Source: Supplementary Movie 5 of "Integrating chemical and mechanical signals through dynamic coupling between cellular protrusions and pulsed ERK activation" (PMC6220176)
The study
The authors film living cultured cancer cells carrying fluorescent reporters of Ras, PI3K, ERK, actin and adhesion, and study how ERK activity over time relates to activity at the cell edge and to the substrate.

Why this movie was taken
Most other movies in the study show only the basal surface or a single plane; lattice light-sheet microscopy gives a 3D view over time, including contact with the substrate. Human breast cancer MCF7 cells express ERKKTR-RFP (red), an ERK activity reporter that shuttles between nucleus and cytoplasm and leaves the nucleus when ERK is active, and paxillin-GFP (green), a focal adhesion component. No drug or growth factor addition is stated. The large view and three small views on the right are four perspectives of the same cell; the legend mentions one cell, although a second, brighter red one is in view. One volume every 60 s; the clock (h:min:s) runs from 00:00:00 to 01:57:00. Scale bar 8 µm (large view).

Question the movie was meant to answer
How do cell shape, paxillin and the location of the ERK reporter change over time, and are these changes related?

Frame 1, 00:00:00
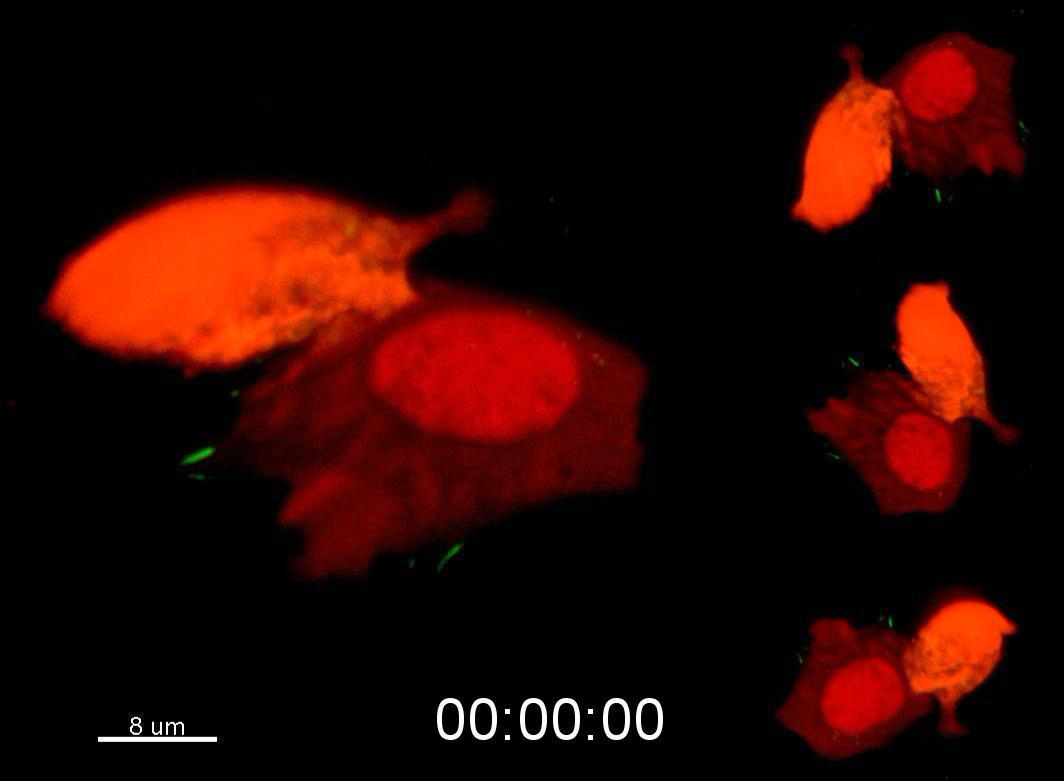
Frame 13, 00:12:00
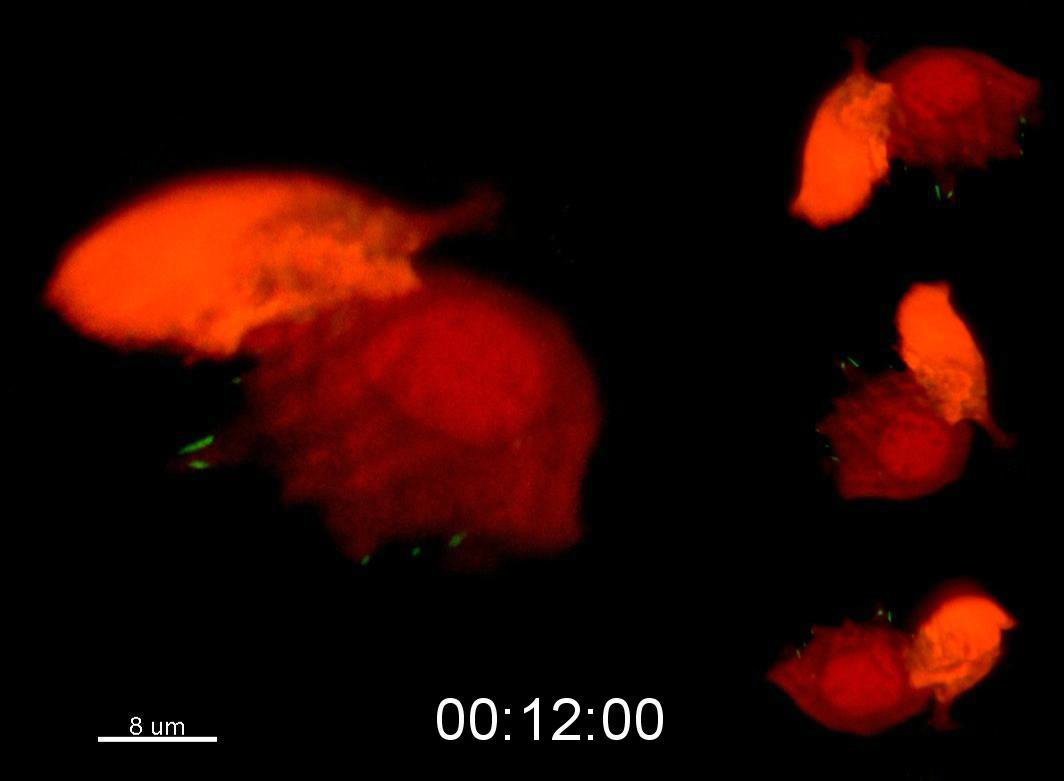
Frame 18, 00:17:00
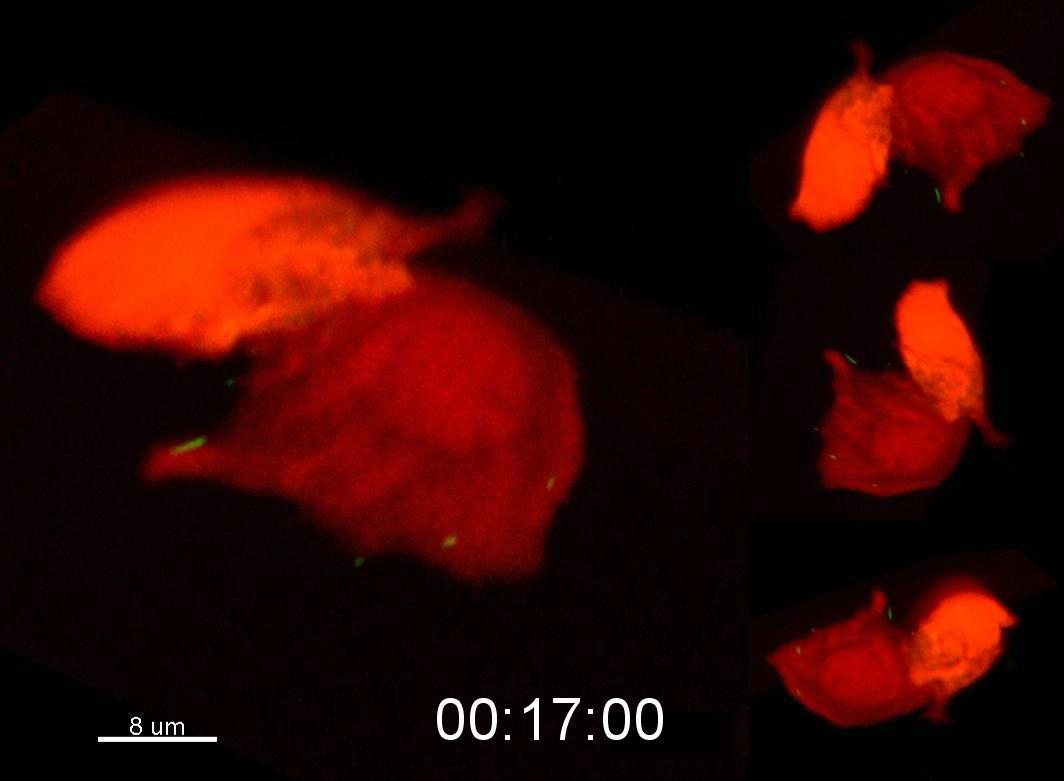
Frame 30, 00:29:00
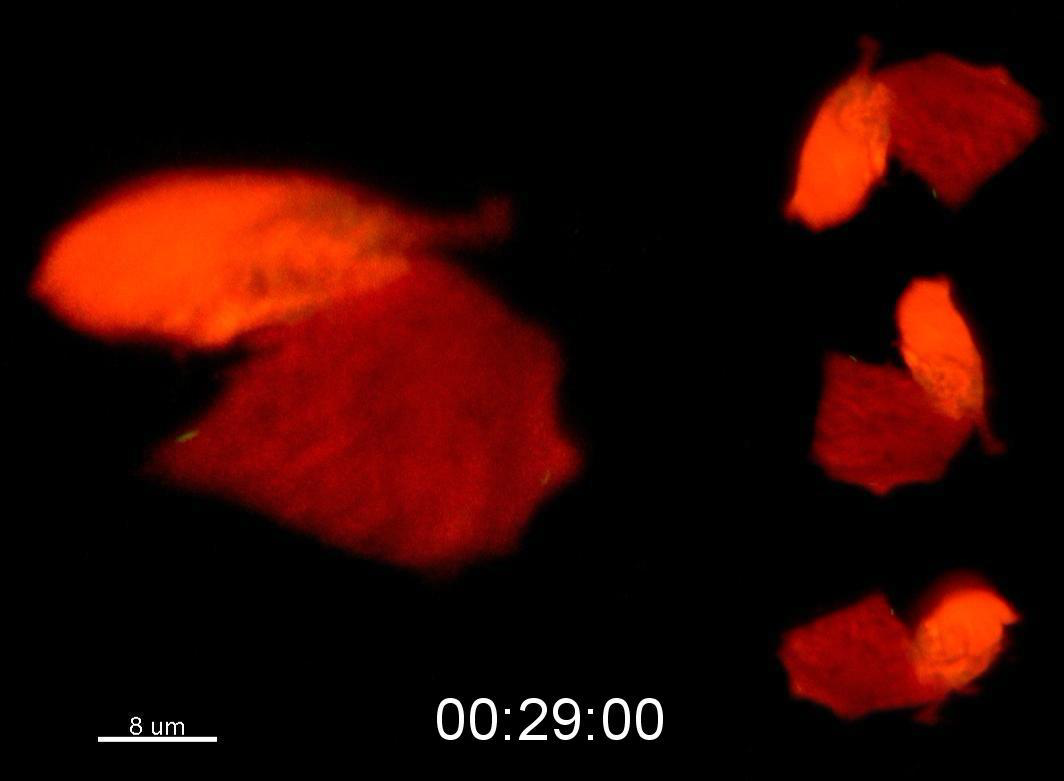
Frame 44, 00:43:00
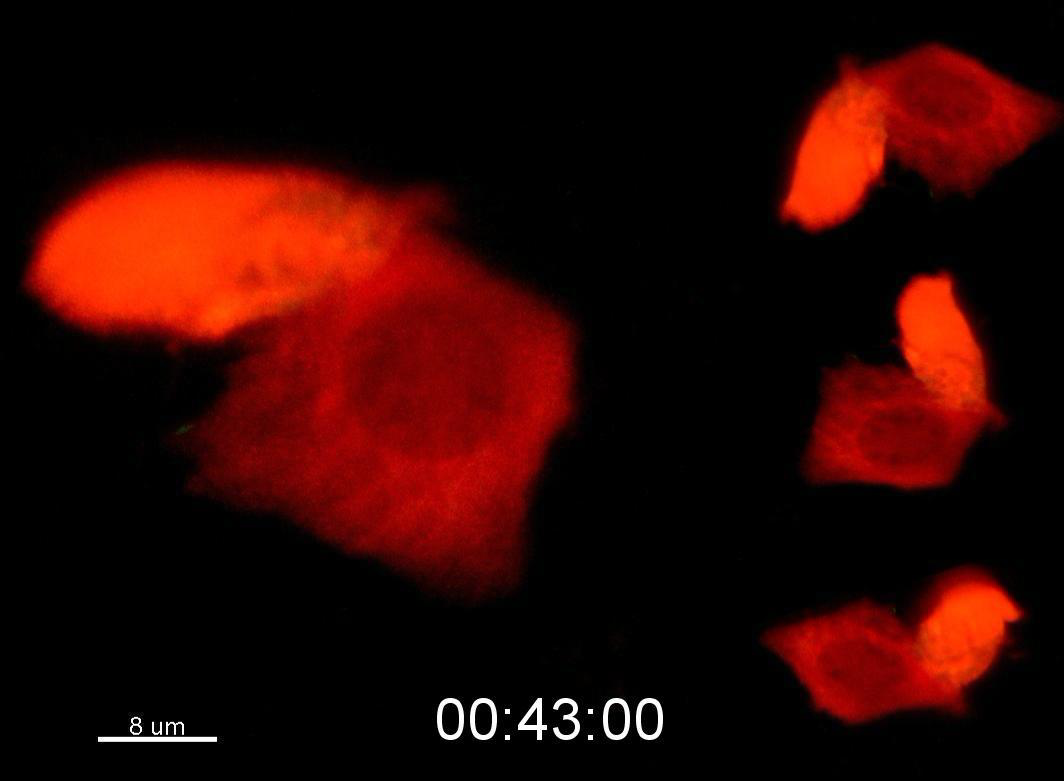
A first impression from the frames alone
Slow, near one-way ERKKTR export with no stated stimulus. Frames: the nuclear signal starts at about 2.3 times the cytoplasmic signal (earlier notes), reaches parity near 27 min and about 0.8-0.9 by 43-48 min, and the nucleus stays dark to 117 min. Known: this reporter can relocate within minutes, and spontaneous ERK activity in epithelial cells is often pulsatile. Inference: a drift over about 40 min followed by a plateau looks more like a slowly changing input than one pulse. Candidates are progressive re-spreading and adhesion change, imaging light stress, or signals from the neighbour. Because export is already under way in the first minutes, the start of imaging is itself a suspect trigger.

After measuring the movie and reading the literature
ERK reporter leaves nucleus in slow steps
In one breast cancer cell with no stated stimulus, the ERK reporter moves out of the nucleus over about 40 minutes, in steps rather than one smooth drift, and stays out for the remaining 75 minutes; the authors already show the export itself in a figure panel, and its cause in this cell is untested.

Said first: the tests that would settle cause (mutant reporter, inhibitors, light-dose series, pre-recording) cannot be run here, and everything below is one cell in a rendered movie.

The observation holds. The nucleus of the flatter MCF7 cell starts more than twice as bright as its cytoplasm, reaches parity near 27-28 min, is darker than the nearby cytoplasm by 40-47 min and never recovers by 117 min. Three other perspectives of the same cell agree for the first 23 min. Nuclear signal drops while perinuclear signal rises, so uniform bleaching does not explain it. Against a wider cytoplasm region, though, the first plateau is only parity.

The shape differs from the first description. Export is stepwise: a fast fall over 0-3 min, a pause to about 7 min, a steady fall to about 30 min, a slower one to the plateau, and a second step at 75-80 min. It drifts partly back near 53 min.

The lower edge advances sideways, sector after sector, between 2 and 16 min, while the opposite border withdraws and lower-body area shrinks by 14% to 12 min. Progressive re-spreading is therefore a poor account of the early phase. Half of the C/N rise comes at 24 min, in the paper's order but with a lag of 8 min or more against its five. The first three minutes and the start of the second step precede the main edge advances, and cell rotation was not separated from protrusion.

Light stress is a fair suspicion without pre-recording. One other MCF7 cell on the lattice microscope, imaged twice as often, shows no export in 29.5 min, but colours differ, dose is unknown and it was chosen as a negative example. In Movie 12, 4 of 4 MCF7 cells export: two within about 6 min, two after about 15 min; all return at least partly. Fig. 6e in that experiment used low EGF, though the legend does not state EGF for the movie's panel. The sustained form repeats in 0 of 5 movies.

The source paper already shows this export at 9, 17, 26 and 40 min, and says that pulses can fuse and that frequent protrusions give persistent exclusion, in SKOV3. Pulsatile-to-sustained ERK behaviour is reviewed in other epithelial cells. Left over are the early onset, the long plateau and the sideways edge advance in one cell. A new case of known behaviour, cause untested, low interest.

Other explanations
1. Light-triggered ERK or stress activity (about 20%). For: decline in the first interval; no pre-recording; neighbour green fades from about 65 to 14. Against: Movie 7, 1 lattice light-sheet MCF7 cell at twice the volume rate, shows no fall: N/C drifts up, 2.60 to 2.83 and 2.36 to 2.75, with a brightness jump near frame 37. Fluorophores differ, dose is unknown, and it was chosen as a no-activation example. In Movie 12, 2 of 4 cells (soft gel) stay near their starting ratio for about 15 min before export, but 2 of 4 (stiff gel) export within 3-6 min, so the comparison is mixed. Not excluded.
2. Input from the touching neighbour (about 10%). Contact throughout; neighbour saturated, so untestable.
3. Handling or mounting before filming, or medium change (about 10%). Export is under way at frame 1; no timing found in the Methods passages read.
4. Geometry, bleaching or rendering artefact (about 5%). Against: four perspectives agree, opposite nuclear and ring changes, nuclear contrast inverts. The paper's volume-marker control (Supp. Fig. 2a, epifluorescence, 2 other cells) shows GFP C/N nearly flat. Magnitudes may still be distorted.
The first reader's 'slowly changing input rather than one pulse' is partly right: not one pulse, but stepwise rather than a smooth drift. I did not fit a merged-pulse model.

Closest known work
PMC6220176 (source, opened) is nearest: same cell, same export, protrusion coupling, fused pulses, persistent exclusion with frequent protrusions. Left as new: export already under way in the first minutes, the long plateau of this one MCF7 cell, and the sideways edge advance.
PMC6387119 (review, opened by keyword): MCF10A bursts of 20-30 min becoming sustained at high EGF; NRK-52E pulses without growth factor. Same: spontaneous pulses and pulse-to-sustained shift. Differs: other cells, no 3D edge measurement.
PMC8718804 (opened by keyword): blue light affects PC3 motility; passages read do not test ERK.
PMC5988836 (not opened, abstract opening only): sustained and pulse-like ERK modes in intestinal epithelial cells.
PMC8947587 (not opened, abstract opening only): LED light, ROS and FAK in HaCaT cells; a possible light route.

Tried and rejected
Smooth single drift: rejected by piecewise fits. Net re-spreading as early driver: rejected, lower-body area falls until 12 min with a brightness-scaled threshold; the fixed-threshold area rise at 13-16 min is partly brightness and background. Export before any edge advance: not kept for the sustained phase, since sectors move at 1-6 min, but it still stands for 0-3 min. Repeated frames: smallest frame difference 0.98, none; large differences at frames 15-18 match the display fault. Neighbour as trigger: untestable, saturated. Edge sectors beyond about 110 degrees discarded because rays cross notches. The nuclear/ring ratio can see a fall: it does in this movie, and a hand-placed version does in Movie 12, so Movie 7's lack of fall is informative but n = 1.

